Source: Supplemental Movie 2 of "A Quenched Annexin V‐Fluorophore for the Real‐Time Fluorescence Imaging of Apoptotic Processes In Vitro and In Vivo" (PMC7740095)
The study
The authors make Q-annexin V, an annexin V carrying a near-infrared dye (ATTO655), designed to be dark in solution and to light up when it binds phosphatidylserine exposed on the outside of apoptotic cells. They test it without washing in cultured cells, 3D cultures and mice.

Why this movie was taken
ZHBTc4 mouse embryonic stem cells, in which doxycycline (Dox) shuts off the pluripotency factor Oct4, were filmed with or without Dox. From the text and file order, this is the culture without Dox; the companion movie shows Dox-treated cells. Q-annexin V and propidium iodide (PI, enters cells with leaky membranes) were left in the medium. Single panel: grey transmitted light with fluorescence overlaid. Green is probably Q-annexin V and red PI, as in the paper's 3D images; colours are not stated for this movie. Confocal, one image every 30 min for 3 days; the file has only 35 frames, so the interval between frames is uncertain. No clock or scale bar is visible.

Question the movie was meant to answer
How do cells without Dox grow and look over time, and do any become labelled by Q-annexin V or PI, when and where?

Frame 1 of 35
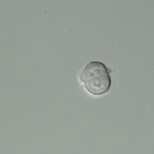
Mouse embryonic stem cells divide rapidly and hold on to one another through E-cadherin, so a founder cell normally grows into a compact, domed colony. In ZHBTc4 cells, Oct4 comes only from a transgene that Dox can silence. Here, probably without Dox, Oct4 should stay on and the cells should keep self-renewing. The two probes in the medium report different stages of death. A living cell's flippases keep phosphatidylserine on the inner membrane leaflet, out of reach of Q-annexin V. Apoptotic caspases inactivate flippases and activate scramblases, exposing the lipid while the membrane can still exclude PI; PI reaches nucleic acids only once the membrane leaks. The movie therefore tests how much death accompanies ordinary growth.

At the start, the culture here is a single founder unit that looks alive: its outline is smooth and intact, without blebbing or shrinkage, and neither probe gives a distinct signal at its surface or over a nucleus. Its oval form holds two regions with dark, nucleolus-like spots, so it is probably two tightly joined daughter cells, though no boundary is clear and one cell with several nucleoli remains possible. A small tuft at its side may be a membrane protrusion or attached debris. It has barely spread, consistent with recent seeding or strong cell–cell cohesion.

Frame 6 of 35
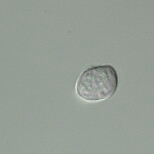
The founder unit is growing into a small colony, and its cells re-compact after briefly bulging apart. Midway through the interval it opened into about three rounded lobes separated by clefts, so by then it held at least three cells. It then drew back into a smooth oval, with a last notch closing at its edge. Recent division probably caused the lobing, since mitotic cells round up and loosen their contacts, but no cleavage is resolved. Resealing fits E-cadherin adhesion and cortical actomyosin tension pulling the cells together. The colony now covers roughly half as much area again, with internal boundaries hard to see.

The side tuft lengthened into a thin projection, then gave way to a low, broad bulge, which favours a membrane protrusion over debris.

Lobing here was not apoptotic blebbing: it reversed without shrinkage, and PI stayed absent. Faint flecks of probable Q-annexin V signal lie inside the cells rather than along their surfaces, so endocytosed probe, autofluorescence or image noise is likelier than exposed phosphatidylserine.

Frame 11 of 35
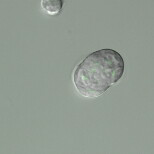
The colony keeps growing by repeating the same cycle: its cells loosen, then compact again. It enlarged gradually, then one end abruptly rounded into a separate lobe behind a deep cleft, trailing thin edge projections that look like retraction fibres. By the next image it had resealed into a smooth oval, and it has since elongated, with a new notch on one flank. Its projected area is again up by roughly half. Division probably drives this, as rounding cells briefly weaken their adhesions before cadherin and cortical tension restore them, though no cytokinesis is resolved and cell motility could also open the cleft.

A second cell or small cluster has entered at the field's edge, first irregular, then rounded; it may have migrated or drifted in.

The probable Q-annexin V flecks are somewhat clearer but change position and stay inside the colony. Without a labelled rim, shrinkage or clear PI signal, endocytosed probe or autofluorescence still fits better than apoptosis.

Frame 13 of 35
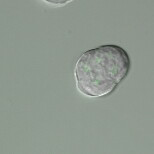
The colony keeps growing as one cohesive body, now mainly by widening across its short axis, so the elongated oval becomes plumper. The flank notch almost smooths out and then returns, while shallow indentations appear elsewhere along the margin. These probably mark where individual cells meet: cortical tension rounds each cell's free surface, while E-cadherin contacts hold the group together. The deep lobing seen earlier does not recur, and no division is resolved, so the widening could reflect cell growth, rearrangement or slight spreading.

The probable Q-annexin V signal now sits in about four separate interior patches rather than scattered flecks. Endosomes and lysosomes often cluster beside the nucleus, so each patch could be one cell's store of internalised probe or autofluorescent material, but cell boundaries are too faint to confirm this. With no labelled rim, shrinkage or PI-positive nucleus, the cells still look alive.

The neighbour has mostly left view; its remaining edge is broader and uneven, suggesting that it moved and perhaps re-spread after rounding.

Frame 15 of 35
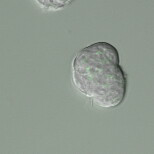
The colony goes through another round of loosening and re-compaction, this time involving more of its cells at once. The plump oval breaks into about four lobes, one of them nearly spherical behind a deep cleft, so at least four cells were probably present. By the next image most lobes have been drawn back in, leaving a longer, two-lobed colony with a notch on each flank. Near-synchronous division of related cells could explain several lobes rounding together, but no cleavage is resolved, and motility or weakened adhesion remains possible. Fine filaments left at one cleft and along the opposite margin resemble retraction fibres, which would mean the cells pulled inward from matrix contacts.

The probable Q-annexin V signal redistributes into more, smaller interior patches; division could have split the intracellular stores, though movement through focus could do the same. The rounded lobe acquired neither a labelled rim nor PI and was reabsorbed, arguing against apoptosis. The neighbour moves further into view, with a rougher, apparently unlabelled edge.

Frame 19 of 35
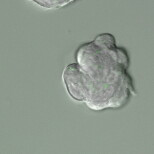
The colony first completes its re-compaction, then loosens more extensively than before. The cells seal into a smooth oval and fill out to a rounder shape, then shallow notches reappear and about six lobes bulge out by the latest image. The projected area is up by perhaps a third, so growth continues. Another round of mitotic rounding in several related cells is plausible, especially for the smaller lobes, but no cleavage is resolved. The margins have become thick and softly focused, suggesting that cells are piling into a dome. A tapered flank projection is probably a protrusion or retracting tail.

Loose rounded cells briefly appear beside the neighbour, then a blurred globe appears at the colony's flank. It could be a drifting cell that attached, or a colony cell bulging above the focal plane, so not every new lobe need come from division.

The probable Q-annexin V flecks stay internal and are now sparser, perhaps because cells moved out of focus. With no labelled rim or PI, even the small lobes lack evidence of apoptosis; whether they reseal will test this.

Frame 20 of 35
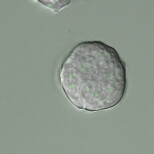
The colony passes the test set by the last note: every lobe is drawn back in within one frame interval, leaving a nearly round, smooth-edged body. The small lobes are no longer separate, and no fragments are left behind, so they were most likely living cells that had rounded up temporarily, not apoptotic bodies. Cadherin contacts zipping together under cortical tension would explain how quickly the clefts closed. The large side lobe seems to be incorporated rather than lost: a faint curved boundary still outlines it inside the colony, and a small notch remains where its cleft met the margin. The tapered projection has withdrawn to a small nub, as expected of a retracting tail. Projected area changes little, so this is mainly rearrangement.

About six interior patches of probable Q-annexin V signal are now visible, supporting the idea that their earlier sparseness was partly a focus effect. Neither a labelled rim nor PI appears. The neighbour's visible edge has drawn to a point, probably a protrusion or a site of adhesion.

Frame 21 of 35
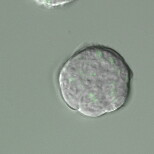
The colony holds its compact state and grows slightly: the projected area rises by about a tenth and the outline becomes almost circular. The boundary of the former side lobe can no longer be traced inside, consistent with that lobe's cells being integrated, although a focus change could also hide it. Compaction is not uniform. The old notch persists, and a second one now sets off a low bulge between them, probably one or a few cells whose free surface is rounding under cortical tension.

The opposite margin has drawn inward, leaving a fringe of fine projections and a faint thin skirt, probably retraction fibres or a lamella still touching the substrate. The flank nub has enlarged again, favouring an active protrusion over a simply retracting tail.

The probable Q-annexin V patches are rearranged, two now lying near the margin, but they form no continuous rim, and no PI-positive nucleus appears, so apoptosis remains unsupported. The neighbour has withdrawn its pointed tip, leaving a ruffled edge with similar faint patches.

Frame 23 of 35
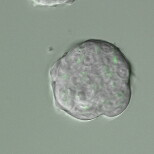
The colony resumes growing and spreading, then loosens along one side. It first fills out into a smoother, squarer body, erasing one notch, then broadens to roughly 30% more projected area than before. A lobe now bulges behind a deepening cleft, with a shallower indentation on its other side. It probably holds one or more cells whose cortical tension is rounding their free surface, perhaps for mitosis, but no cleavage is resolved.

On the opposite side, the thin skirt has widened into a scalloped sheet, which favours a spreading lamella over retraction fibres alone. The flank nub thinned to a frayed thread and then a faint wisp, so it now looks more like a withdrawing tail.

Several oval, nucleus-like outlines show inside, some with nucleolus-like spots, as expected of living cells. A new ridge and hollow deeper in may be a cell rounding or overlapping its neighbours.

One probable Q-annexin V patch near the margin is brighter in both new images, so it deserves following, but it remains a compact spot without a rim, shrinkage or PI.

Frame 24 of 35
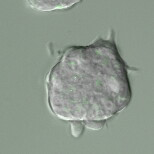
The colony stops bulging and starts reaching outward. The lobe is drawn back into a squarer body of about the same area, leaving only a small notch, so again it behaved like living cells rounding temporarily. Several processes have appeared within one interval. On one side, a tapered projection and a thin spike extend from margins that have become straight or concave, as expected when actomyosin tension pulls between anchored points; they could be new protrusions or retraction fibres.

Near the notch, two smooth, blunt protrusions without visible granules have emerged. These are probably pressure-driven blebs or broad lamella-like protrusions of living cells. Early apoptotic blebbing is possible, but neither carries probable Q-annexin V or PI signal, and the colony has not shrunk.

The brighter marginal patch is gone, with only dimmer interior patches nearby, which fits moving vesicles or a focus change better than progressing apoptosis. A smooth pale oval inside may be a vacuole, small cavity or overlapping cell. The neighbour, now further in view, has a bright patch along its edge, worth following as possible surface labelling.

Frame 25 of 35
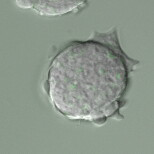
The colony divides into two mechanical states: a tightly compacted dome and a thin, adherent fringe. Its squarish main body becomes almost circular at about the same projected area, as expected when cadherin adhesion and cortical tension minimise its free surface. On one flank, a flat sheet now joins the former tapered projection and spike as its corners. Its concave edges between pointed tips suggest contractile tension between substrate adhesions, so these structures were probably anchored points of a spreading lamella or flattened cell, rather than retraction fibres alone.

The longer blunt protrusion has gone and the other is reduced to a small cap, with new bulges and a pointed process nearby. This turnover favours living blebs or protrusions over progressive apoptosis, and none is clearly probe-labelled. The pale oval is no longer visible, through closure, movement or a focus change.

Probable Q-annexin V patches are rearranged but internal, with no rim or PI. The neighbour's bright edge patch has not persisted, weakening the surface-labelling reading; it now has a smooth bulge and small, largely unlabelled edge beads.

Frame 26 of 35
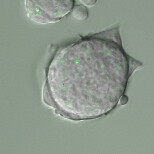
The colony keeps its compact dome while the fringe pulls tighter against its anchors. The dome is smoother and only marginally larger, having absorbed the bulges along its lower margin. On the flank, the two outer tips hold almost the same positions or reach slightly farther, but the sheet between them has drawn back to the dome, leaving two tapered triangles. This supports contractile tension between persistent adhesions, although the dome could also have expanded over the sheet. Elsewhere a thin skirt has broadened into a rounded lamella, so parts of the fringe are still spreading.

The blunt cap and pointed process are gone; one small, smooth bead remains nearby, probably a bleb or pinched-off fragment, without probe signal.

One probable Q-annexin V spot inside the colony is brighter than the rest, but it is compact, with no rim or PI. The neighbour, further in view, also has bright internal spots. Two smooth spheres beside it could be loose cells or large blebs; neither is clearly labelled, so death is unsupported.

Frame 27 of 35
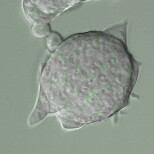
The colony grows and pushes outward again: its dome covers roughly a quarter more projected area and stays smooth along most of its margin. The fringe is remodelled unevenly. One lamella extends into a long, blunt process, and a second bulge beside it leaves a concave notch, probably where actin-driven spreading outpaces cortical tension. On the opposite flank, one anchored triangle keeps its point farther out, while the other becomes a narrow strip as the dome expands toward its tip.

The two spheres beside the neighbour, or similar ones, now form a chain touching both colonies. Their granular interiors, one with a faint fleck, favour small rounded cells over blebs; cadherin contacts may hold the chain together, but fusion of the colonies is not seen.

The bead is gone, and short rods lie off that margin, perhaps retraction-fibre remnants. The brightest probable Q-annexin V spot has given way to many dim internal flecks, consistent with moving vesicles or a focus change. With no labelled rim or PI, the cells still look alive.

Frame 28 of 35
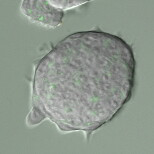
The colony withdraws most of its outer attachments and keeps growing as a tighter dome, about a tenth larger in projected area. Both anchored triangles are gone within one interval, leaving only short spikes along that flank, probably because their adhesions released and cortical tension pulled the membrane in. The long process has shortened to a blunt stub and the bulge beside it has flattened, while a new thin spike marks another probable anchor or retraction fibre.

The chain of rounded cells has also parted, so its contact with the colony was weak or temporary; only a small spike and wisp remain there. The neighbour now has a flat, ruffled lobe where the nearer cell sat. That cell may have spread and joined it, but either cell could have drifted away.

The neighbour's lobe holds a bright, compact patch of probable Q-annexin V signal, and its tip has a faint tint that could be PI, debris or an edge effect. Without a labelled rim or PI-filled nucleus, death is not established. The colony's own patches remain internal.

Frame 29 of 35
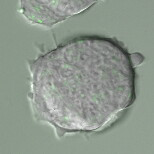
The colony stops expanding and rounds up in depth, its projected area level or slightly smaller. Its margin has become thicker and more softly focused, and one lower flank has flattened behind a blurred border, which suggests an overhanging dome, although a focus shift could contribute. The blunt stub has withdrawn, while the flattened bulge beside it is now a pointed triangle, probably pulled taut against an adhesion. A smooth, nearly granule-free bud has emerged on the opposite flank, along with a smaller bead elsewhere. Both are probably pressure-driven blebs, and neither carries clear probe signal.

The neighbour compacts too: the cleft beside its ruffled lobe has sealed, favouring a cell that joined over one that drifted off. A thin thread now runs between the colonies, perhaps a retraction fibre or filopodium.

The neighbour's faint tip tint has gone, weakening the PI reading. A bright bead on its outer edge could be debris or a labelled bleb. Probable Q-annexin V patches remain internal in both colonies, without a labelled rim, so apoptosis remains unsupported.

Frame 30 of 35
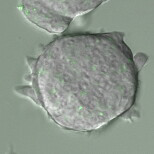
The colony stays compact while exchanging one set of substrate contacts for another. Its dome is rounder and slightly larger, and the blurred, flattened flank has filled out to a smooth margin. The triangle below has withdrawn, while two tapered processes extend on the neighbouring flank and a darker, granular flap spreads from beneath the dome on the opposite side. The flap is probably a lamella or a flattened edge cell pulled taut by its adhesions. The smooth bud has persisted and become tapered, so an anchored protrusion now seems likelier than the short-lived bleb I suggested.

The neighbour pushes a rounded lobe toward the colony until the two appear to touch where the thread ran. A cleft separates this lobe from its parent, so the earlier sealing was reversible; no fusion is visible.

The neighbour's outer bead now carries clear probable Q-annexin V signal, making a labelled bleb or dying fragment more plausible, though sticky debris remains possible. The colony's spots remain internal, without a labelled rim or PI-filled nucleus.

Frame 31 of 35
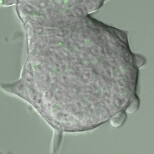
The colony and its neighbour join into one body: the cleft between them is replaced within one interval by a broad, cell-filled neck with concave sides. Cadherin contacts probably zipped along the touching surfaces while tension smoothed the junction. This is tissue-level merging, with no evidence that individual cells fused, and faint lines across the neck may mark the old interface. Some overlap in depth is possible.

The merged mass also pulls on new anchors. Two long processes extend from the colony's free side, with a straightened margin between them, as expected of a contractile edge held by adhesions. More small, rounded outlines are visible inside, suggesting that this part has flattened.

On the opposite flank, the tapered bud has become round again, reviving the bleb reading, and two smooth spheres replace the flap. These could be blebs or small rounded cells; none is clearly labelled.

On the neighbour's outer flank, a refractile body with probable Q-annexin V signal lies at the very limit of view. It is probably the labelled bead, carried outward as this part of the tissue spread, although its identity cannot be followed across the interval. The other probable Q-annexin V spots remain internal, and no PI-filled nucleus appears.

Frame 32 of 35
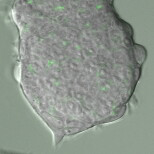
The two colonies consolidate their merger into one continuous tissue. The neck widens by nearly half as its concave sides fill out, and the faint lines that may have marked the old interface can no longer be traced. Spreading cadherin contacts and tissue surface tension would drive this, much as two liquid drops coalesce, with cells probably rearranging across the join.

The free margin remodels too. One long process has withdrawn and a smooth, pale bulge now lies near its former base; the other has shortened to a taut triangle at the end of straightened edges, so that anchor probably still holds. The two spheres are gone, and a flattened marginal lobe with wispy remnants occupies their place, which favours small cells being incorporated, though detachment is possible. The opposite bud has broadened and gained internal texture, making a cell or lamella likelier than the bleb I revived.

Probable Q-annexin V spots remain compact and internal, including one at the new lobe's base. The labelled body on the neighbour's outer flank is out of view. No labelled rim or PI-filled nucleus appears.

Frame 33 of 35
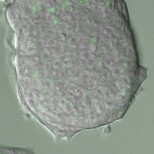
The merged colony rounds out into a single, broader dome, so the join is now nearly as wide as the rest of the tissue. Its last concave flank has straightened, as expected when tissue tension smooths a junction whose cells are rearranging. The lower half has also filled out, and projected area is up by perhaps a tenth, through growth, spreading or both. Individual nuclei are harder to distinguish, probably because the mass has thickened.

Along the free side, the anchored triangle has shortened into two tips with a concave edge between them, while a curved contour separates the dome from its thin skirt. The flattened lobe has been absorbed, leaving fine projections, and the pale bulge is gone. The opposite bud is now angular, supporting an anchored cell or lamella over a bleb.

A small unlabelled bead off the margin may be debris or a shed fragment. Another cell mass extends further into view. Probable Q-annexin V spots are dimmer below and brighter near the join, still compact, with no labelled rim or PI-filled nucleus.

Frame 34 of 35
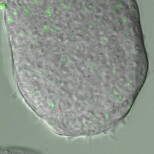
The merged colony grows into a smoother, wider dome and gives up its last pointed anchors. Its projected area rises by roughly a tenth, mostly through widening. The two tips on the free side have withdrawn into a rounded margin fringed with fine hairs. These are probably retraction fibres, left as adhesions released or as the cell edge pulled back from them. The angular bud has been drawn into the flank, which supports an edge cell or lamella joining the colony rather than an apoptotic bleb. The thin skirt is no longer distinct, so the dome may have filled out over it.

A body outside the upper flank now carries the strongest probable Q-annexin V signal yet, where only a pale edge was in view before. It could be a dying cell, a labelled fragment or sticky debris, possibly the earlier labelled bead. Brighter patches just inside the nearby margin could be engulfed fragments or internalised probe. Elsewhere the spots stay compact, without a labelled rim or PI-filled nucleus, so any death appears local while the colony thrives.

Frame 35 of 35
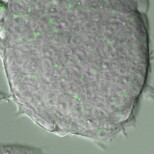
The merged colony keeps growing and takes hold of the substrate again, so the loss of anchors I called "last" was temporary. Its dome fills out along both flanks, gaining perhaps 5–10% in visible area. Pointed processes with concave edges between them now extend from the lower flank, and a thin lamella with fine projections spreads beneath, probably through actin-driven spreading against contractile tension. Near the upper shoulder, a curved cleft sets off a rounded lobe, either loosening colony cells or an overlapping cell mass.

The body outside the opposite upper flank keeps its probable Q-annexin V signal, now beside bright, rounded, refractile pieces. That favours a dying cell breaking up, although sticky debris remains possible. No PI signal marks it. The colony's own spots move but stay compact and internal.

Overall, a few cells have become a large, cohesive colony, with any suspected death confined to its edge and no PI-filled nucleus visible in the frames examined.

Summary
Mouse embryonic stem cells divide and adhere strongly, so a few cells can become a cohesive domed colony. Times are frame numbers because the interval is uncertain. A small founder unit, probably two cells (frame 1), loosened into lobes at frames 4, 9, 14 and 19, five frames apart, and largely or fully re-compacted by the next frame each time. Mitotic rounding followed by cadherin adhesion and cortical tension probably explains this, although no division was resolved. From about frame 23, the colony formed a compact dome with a changing fringe of lamellae, anchored processes and probable retraction fibres. By frame 30 its projected area was roughly ten times that of the founder. If its shape scaled evenly, that is about five volume doublings, one per six frames. With the 10–14 h cycle usually reported for these cells (PMC4834046), frames would be about 2 h apart, which also fits 35 images over three days; a 30 min interval would be too short. The colony then merged with a neighbour (frames 31–33), the junction broadening like coalescing drops, and kept enlarging to frame 35. Probable Q-annexin V signal inside the colony stayed in small, shifting spots, consistent with endocytosed probe or autofluorescence. The strongest signal lay on material at the colony's outer edge (frames 34–35).

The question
The movie largely answers this. Growth is clear: the cells remain cohesive and expand throughout (frames 1, 19, 25, 30 and 35), including by merging. Probable Q-annexin V spots appear inside the colony by frame 6 and persist, but without labelled rims or shrinkage they do not demonstrate apoptosis. A bead on the neighbour's edge is labelled in frame 30, a similar body lies at the limit of view in frame 31, and a brighter one beside refractile pieces in frames 34–35 may be a dying cell, although debris is possible. No PI-filled nucleus was seen. The companion movie, presumed to be the Dox culture, shows what clear labelling looks like: from about its frame 13, whole rounded cells light up for Q-annexin V and some for PI, with strong Q-annexin V signal at its peak covering nearly a fifth of the field, against under 1% here. Its still-intact colony carried similar faint flecks earlier, so flecks alone do not mark death. Here the medium also gained a faint haze that cells appeared to exclude, perhaps unbound probe that is not fully dark, though display scaling could contribute. Unconfirmed channels, one focal plane and one colony per condition limit the conclusion, and Oct4 was not measured.

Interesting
1. The colony lobes and reseals every five frames, about 10 h if frames are 2 h apart. This is close to one cell cycle, and sister stem cells have similar cycle lengths (PMC4834046), so partly synchronous division of one clone is a good explanation; confidence is moderate, because four cycles are few and an outside disturbance is not excluded. Histone and membrane reporters, imaged every few minutes in 3D, would separate mitosis from motility, and E-cadherin or myosin inhibition would test the resealing.

2. The colonies merge and the neck rounds out over about three frames, suggesting liquid-like tissue. I am confident that they joined, less so that cells mixed. Differently labelled colonies would show mixing; neck-widening rates with altered adhesion or contractility would test the mechanism.

3. Labelled material collects at the edge, with bright spots just inside (frames 34–35). The colony may expel dying cells or engulf their fragments; confidence is low. Caspase and lysosome reporters with 3D tracking would test this, while a non-binding annexin V mutant and a no-probe control would distinguish lipid binding from nonspecific uptake and autofluorescence.

